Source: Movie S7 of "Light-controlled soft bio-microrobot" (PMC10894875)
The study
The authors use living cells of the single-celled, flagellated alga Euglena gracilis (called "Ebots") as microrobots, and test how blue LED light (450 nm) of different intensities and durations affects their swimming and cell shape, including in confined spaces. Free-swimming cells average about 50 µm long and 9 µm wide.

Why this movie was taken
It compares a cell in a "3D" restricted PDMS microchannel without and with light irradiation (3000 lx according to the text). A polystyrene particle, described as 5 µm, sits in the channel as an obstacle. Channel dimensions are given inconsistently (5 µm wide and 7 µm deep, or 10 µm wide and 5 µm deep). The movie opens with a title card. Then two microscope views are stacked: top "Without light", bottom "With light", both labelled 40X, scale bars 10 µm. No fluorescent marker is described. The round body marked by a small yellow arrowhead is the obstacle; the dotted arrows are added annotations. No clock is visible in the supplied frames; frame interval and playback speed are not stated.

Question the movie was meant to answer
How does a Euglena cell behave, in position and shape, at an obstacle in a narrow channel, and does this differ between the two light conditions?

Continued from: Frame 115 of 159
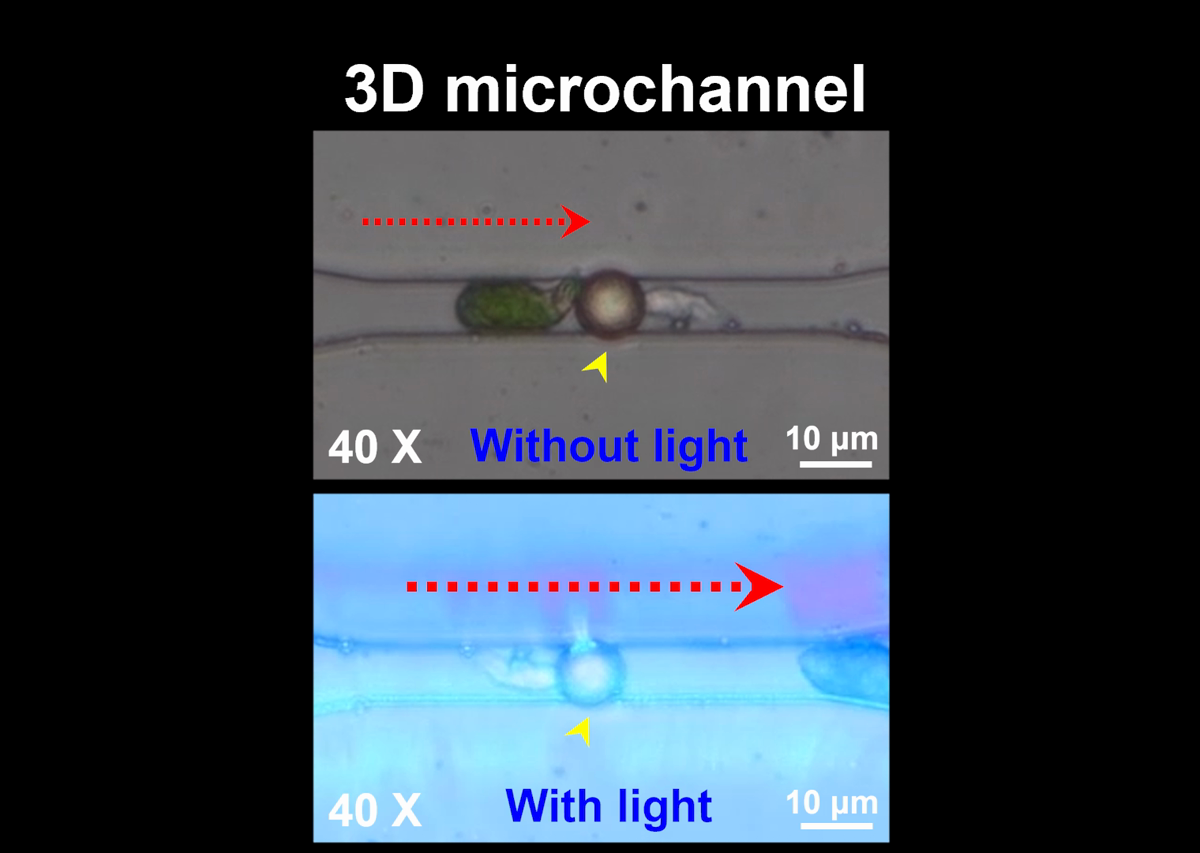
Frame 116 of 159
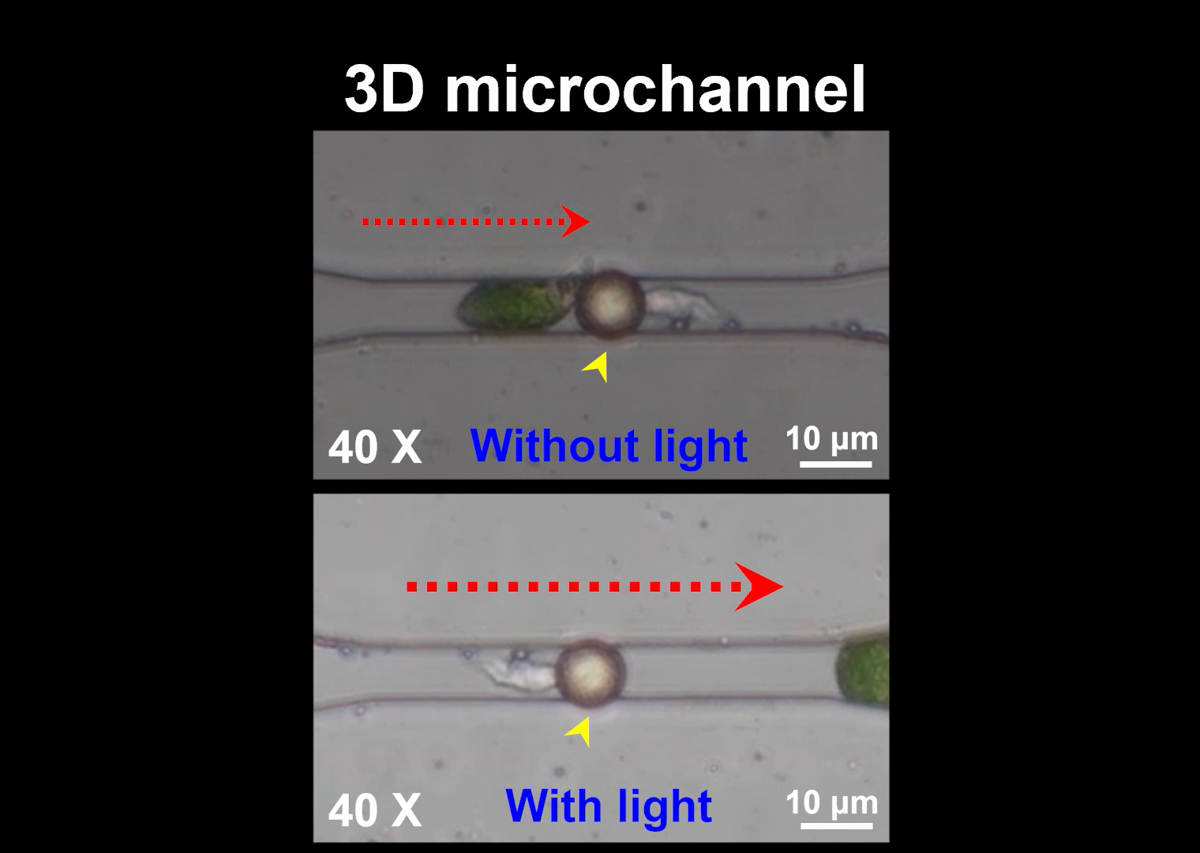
The Euglena in the "with light" view draws in its rear as the fourth blue exposure ends. The rear, tapered under the light, is now blunt, nearly spans the channel and sits about 5 µm farther forward, packed with chloroplasts. Pellicle sliding probably widened this end and pushed cytoplasm ahead, although the front is out of view, so forward travel could account for part of the shift. Contraction has now followed all four exposures, and this shift is larger than the 2 µm blunting just before, although a one-frame rear step of about 3.5 µm has also occurred between flashes. The regular timing favours a light-linked contraction on top of spontaneous metaboly, but a cut at light-off could still hide a slower change.

The unlit cell also reshapes: its rounded rear becomes pointed, its chloroplast-filled body tapers toward the particle, and its thin front presses into the corner, with a faint green tint slightly past the wall line. Cytoplasm is probably being squeezed forward into this process, as in the attempt along the opposite wall, but nothing emerges beyond the particle.

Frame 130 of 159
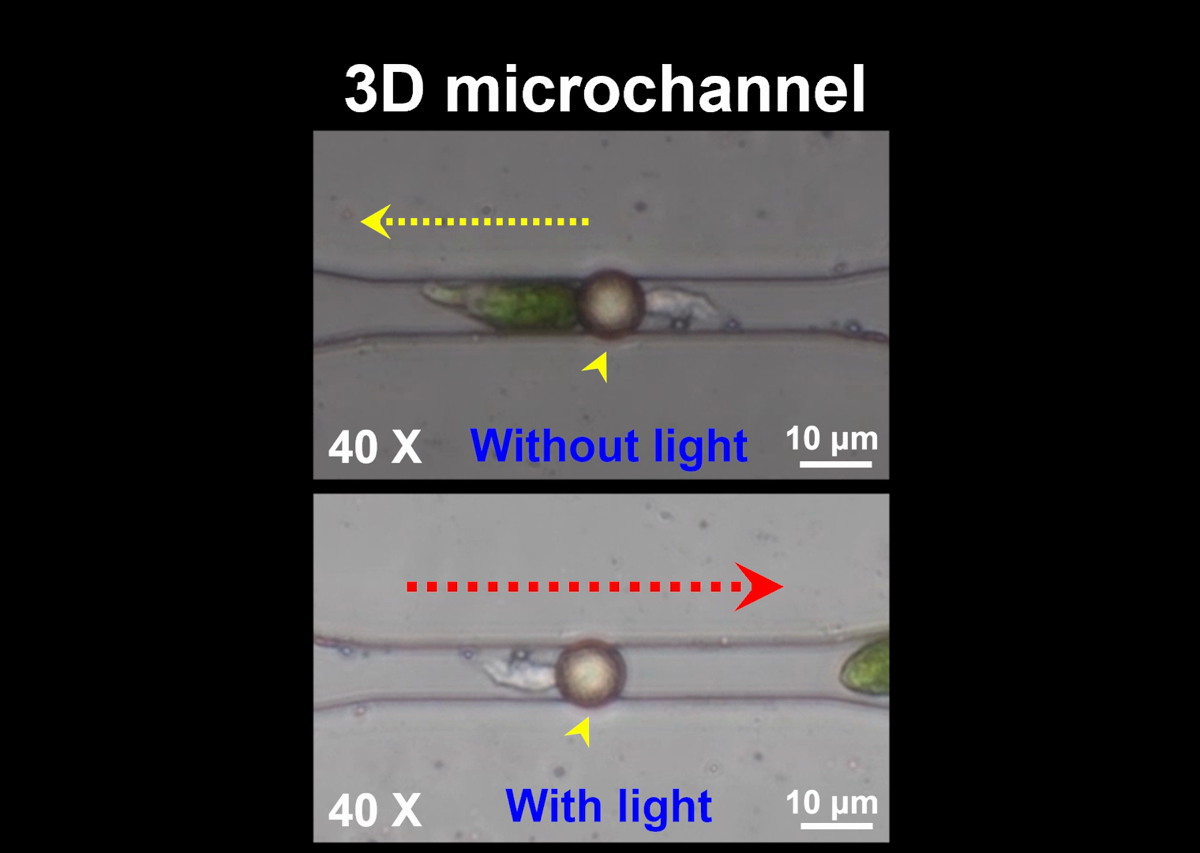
The unlit Euglena stops probing the obstacle and reverses its working end. It first withdraws from the corner and rounds into a plug about 14 µm long against the particle. Inside this compact body the paler, orange-flecked material shifts to the entrance side and appears folded along one wall; a pale, slender process then opens out toward the entrance, lengthens, partly retracts and lengthens again, bringing the cell to about 22 µm. A reddish patch returns at the base of this process, just as it sat at the base of the process that probed the particle, so the eyespot-bearing front has probably folded back and turned around while the cell was compact. Pellicle sliding would allow such a fold. The chloroplast-filled end now lies flat against the particle, and the body has not yet left it, so retreat has only been prepared.

In the "with light" view, the rear moves about 6 µm forward, then slips back almost as far and tapers. No blue light is evident during this. Most of the advance builds up over several frames, so it is probably travel, but it ends with a darker, blunt rear, so contraction without visible blue light, or as an aftereffect of the fourth exposure, also occurs.

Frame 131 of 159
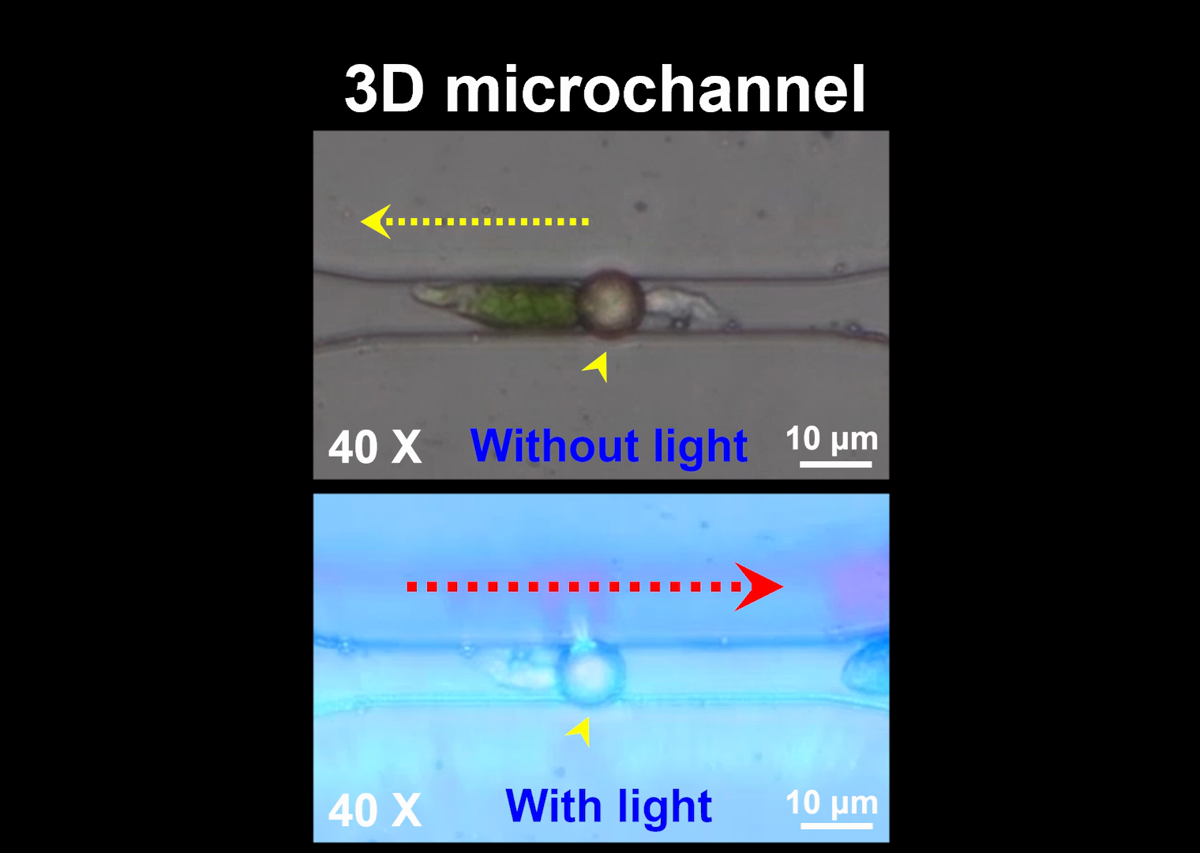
The unlit Euglena keeps extending its pale process toward the entrance, and its cell body now begins to follow. The tip gains only about 1 to 1.5 µm, but the process thickens and chloroplasts spread into its base, so the sharp step between slender process and green body becomes a smoother taper. Pellicle sliding is probably widening this end as cytoplasm flows into it, away from the obstacle. The opposite end still lies flat against the particle, so the cell is lengthening, not yet retreating. Filling of the process with cell contents fits a new leading end better than a passive tail, and agrees with the reddish patch seen at its base just before, though the patch is not distinct now.

The Euglena in the "with light" view receives a fifth blue exposure near the channel exit. Its visible rear stays tapered and within about 0.5 µm of its earlier position, so no immediate response is evident. Earlier contractions appeared as exposures ended, making light-off the more telling moment.

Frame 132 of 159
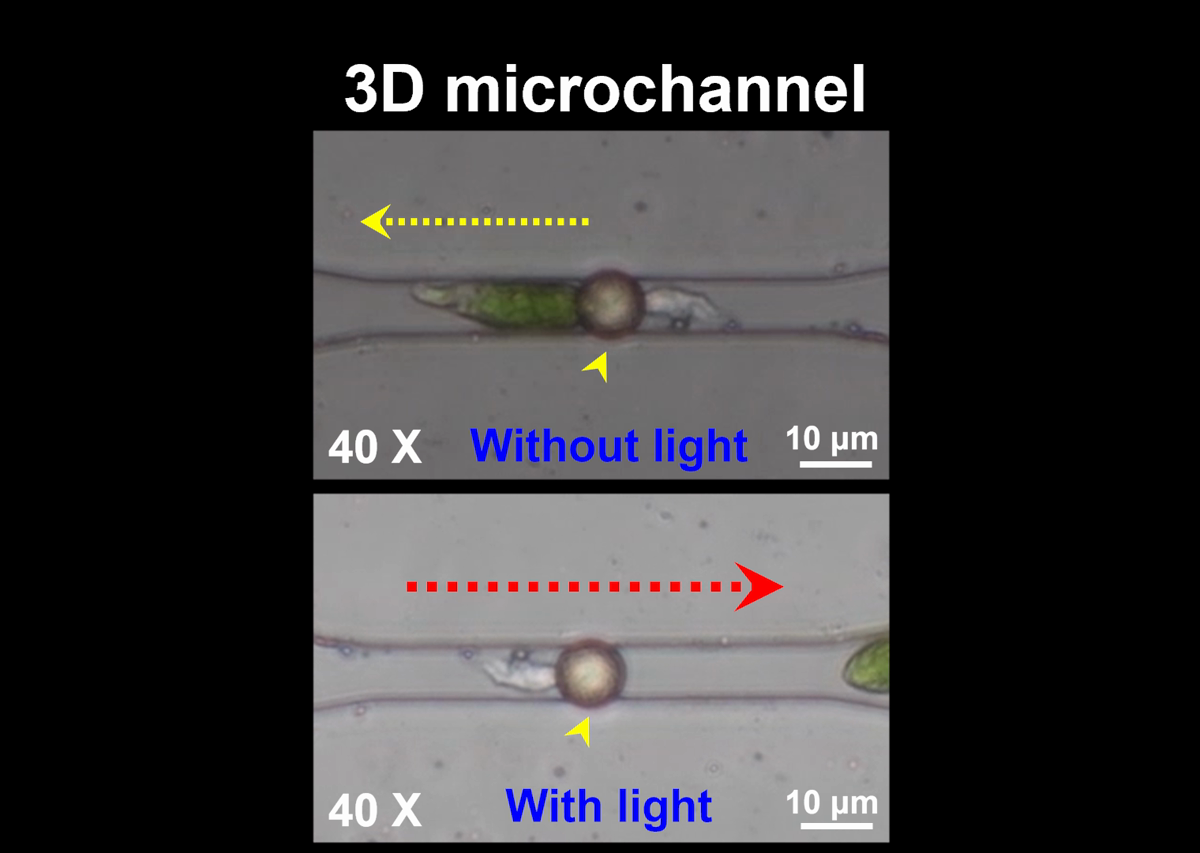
The Euglena in the "with light" view shows no contraction as the fifth blue exposure ends. Its visible rear stays tapered and within about 0.3 µm of its place under the light, with chloroplasts green again almost to the edge. Contraction followed each of the first four exposures, so this exception shows that light-off does not always bring a visible one. The response could fade with repeated exposure, be delayed, or occur in the front, which is out of view. The rear now lies where the channel flares, so looser walls might also change how it reshapes. Spontaneous metaboly that happened to coincide with earlier flashes remains possible, but four in a row makes that less likely.

The unlit cell holds its shape, with the pale process still pointing toward the entrance and its chloroplast-filled end still against the particle. Its retreat has paused over this short interval.

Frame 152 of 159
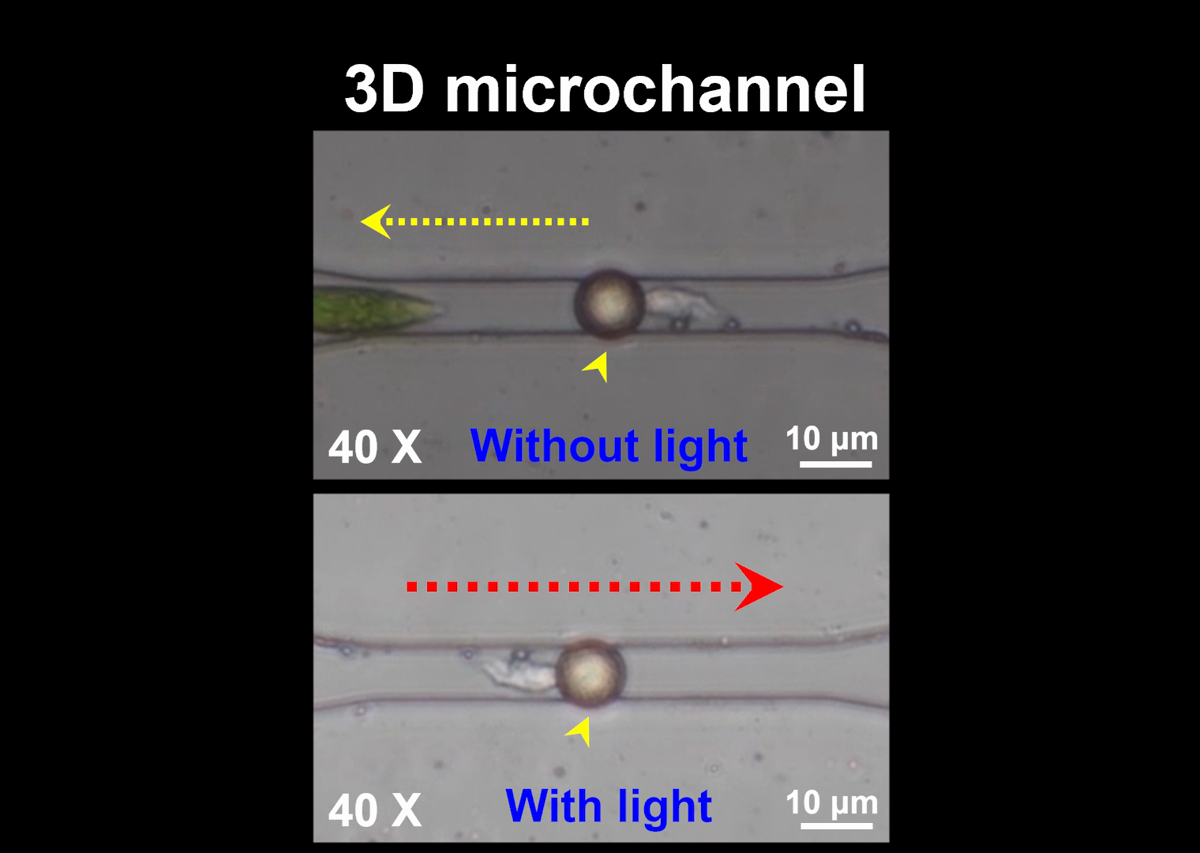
The unlit Euglena gives up on the obstacle and leaves the way it came. It first abandons the extension seen earlier: the pale process bends toward one wall and shortens while the opposite end briefly lifts off the particle, then the cell packs back against it as a plug about 13 µm long. After a pause it re-extends toward the entrance, with reddish flecks near the pale leading end. It then retreats quickly, its rear ending about 19 µm from the particle as a pointed tail.

The eyespot-like flecks and trailing tail strengthen the reading that the cell turned around while compact and left front first. Pellicle sliding probably reshaped it, while flagellar thrust may have driven the faster exit, though a cut could exaggerate the speed.

The Euglena in the "with light" view drifts out of sight with no visible blue exposure. One cell passed and one retreated. The passage began before any visible flash, but most of the body crossed after the first one, so light may have helped without being shown to be the cause.

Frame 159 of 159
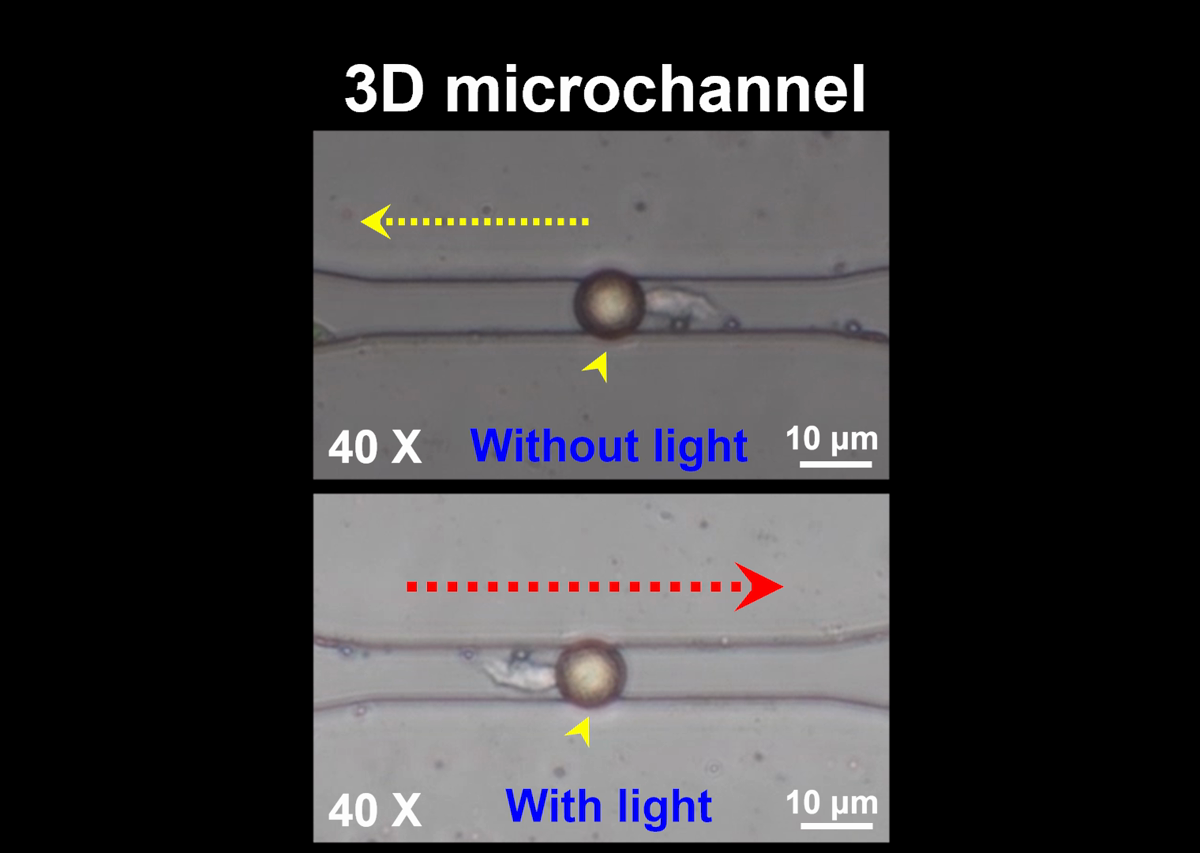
The unlit Euglena completes its retreat, leaving the channel through the entrance. Its tail moves about 16 µm farther from the particle, quickest midway and slower at the end, until only a green sliver remains at the flared mouth. The rear stays smoothly tapered, without the bulging or shortening seen at the obstacle, so the visible part is travelling more than reshaping. This fits flagellar swimming in an open path, although the front is out of view and crawling there cannot be excluded. The tail also shifts toward one wall as the channel widens, probably because the cell is turning or is no longer centred by close walls.

Both particles remain in place, and the "with light" channel is empty of cells. Metaboly thus accompanied both outcomes: one body squeezed through, the other repeatedly probed, once reaching the far side with its tip, and then withdrew. Contraction after the first four flashes makes an effect of light on cell shape likely. With one cell each, unmatched debris and gaps, and passage begun before visible blue light, the movie does not establish light as the cause of getting through.

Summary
*Euglena* reshapes its flexible pellicle, probably by sliding its protein strips, while flagellar thrust may add propulsion. Times are frame numbers, as no clock is shown. Both cells reached an obstacle that stayed in place, and both put a tip past it before any blue light was visible. The unlit cell's tip showed beyond the particle at frames 25–31 and was withdrawn by 34. The "with light" cell's tip came and went, then held, with a green lobe beyond by frame 57. At the first blue flash (59) about a quarter of its visible chloroplast area had crossed. By frame 60 it had contracted from about 27 to 22 µm; its front then advanced roughly ten times faster than just before, and it was clear by 80. Blue light returned at 85–86, 109, 115 and 131. The cell shortened from 26 to 19 µm after the second exposure, drew in its rear after the third and fourth, and left view by 141.

The unlit cell alternately rounded to about 12–14 µm and sent narrow processes along one wall (90–108), then the other (113–116), without its body following. Around frames 117–124 it probably turned round, then withdrew and had almost left view by 159.

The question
The movie answers the behaviour part clearly but the light comparison only partly. A confined cell deforms at an obstacle and either squeezes past (24–80, "with light") or probes repeatedly and retreats ("without light"). Frames 28, 60, 97 and 152 show this.

It does not show that light caused the passage. Entry into the gap preceded visible blue light; most of the body crossed after the first flash, straight after a contraction, so help from light is plausible. There is one cell per condition, debris lies on different sides of the particles, and gaps may differ. The unlit clip repeats images where the other does not, so speeds should not be compared between views. In the study's companion movies an unlit cell passes an obstacle-free straight channel but turns back in a curved one.

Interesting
First, the "with light" cell contracted directly after the first four of five exposures, by 3 to 5 µm at the rear. Spontaneous contractions also occurred (24–25, 91–92), but in the companion obstacle-free movie shortening followed all six exposures and was sometimes visible under the light. A light-triggered contraction is therefore likely, moderately to fairly sure; a brief contraction followed by re-extension could ratchet a wedged cell forward, which is a guess. Uncut recordings with randomised and sham pulses in many cells, plus PAC knockdown, would test it.

Second, the unlit cell probably reversed its front and rear inside the narrow channel by folding while compact. Fairly sure: the reddish, eyespot-like patch moves from the particle side (112–116) to the base of the entrance-side process (124, 129), and a tail trails the exit. Turning could provide escape from a dead end. Faster imaging with a labelled flagellum would test it.

Third, the unlit front reached beyond the particle once and later ran along it 2 to 3 µm outside the wall line. It may probe for gaps and stop where the bulky interior cannot follow, or PDMS may yield. Probing is fairly certain, the limit a guess. Confocal imaging of labelled nucleus and pellicle across calibrated gaps would test this.

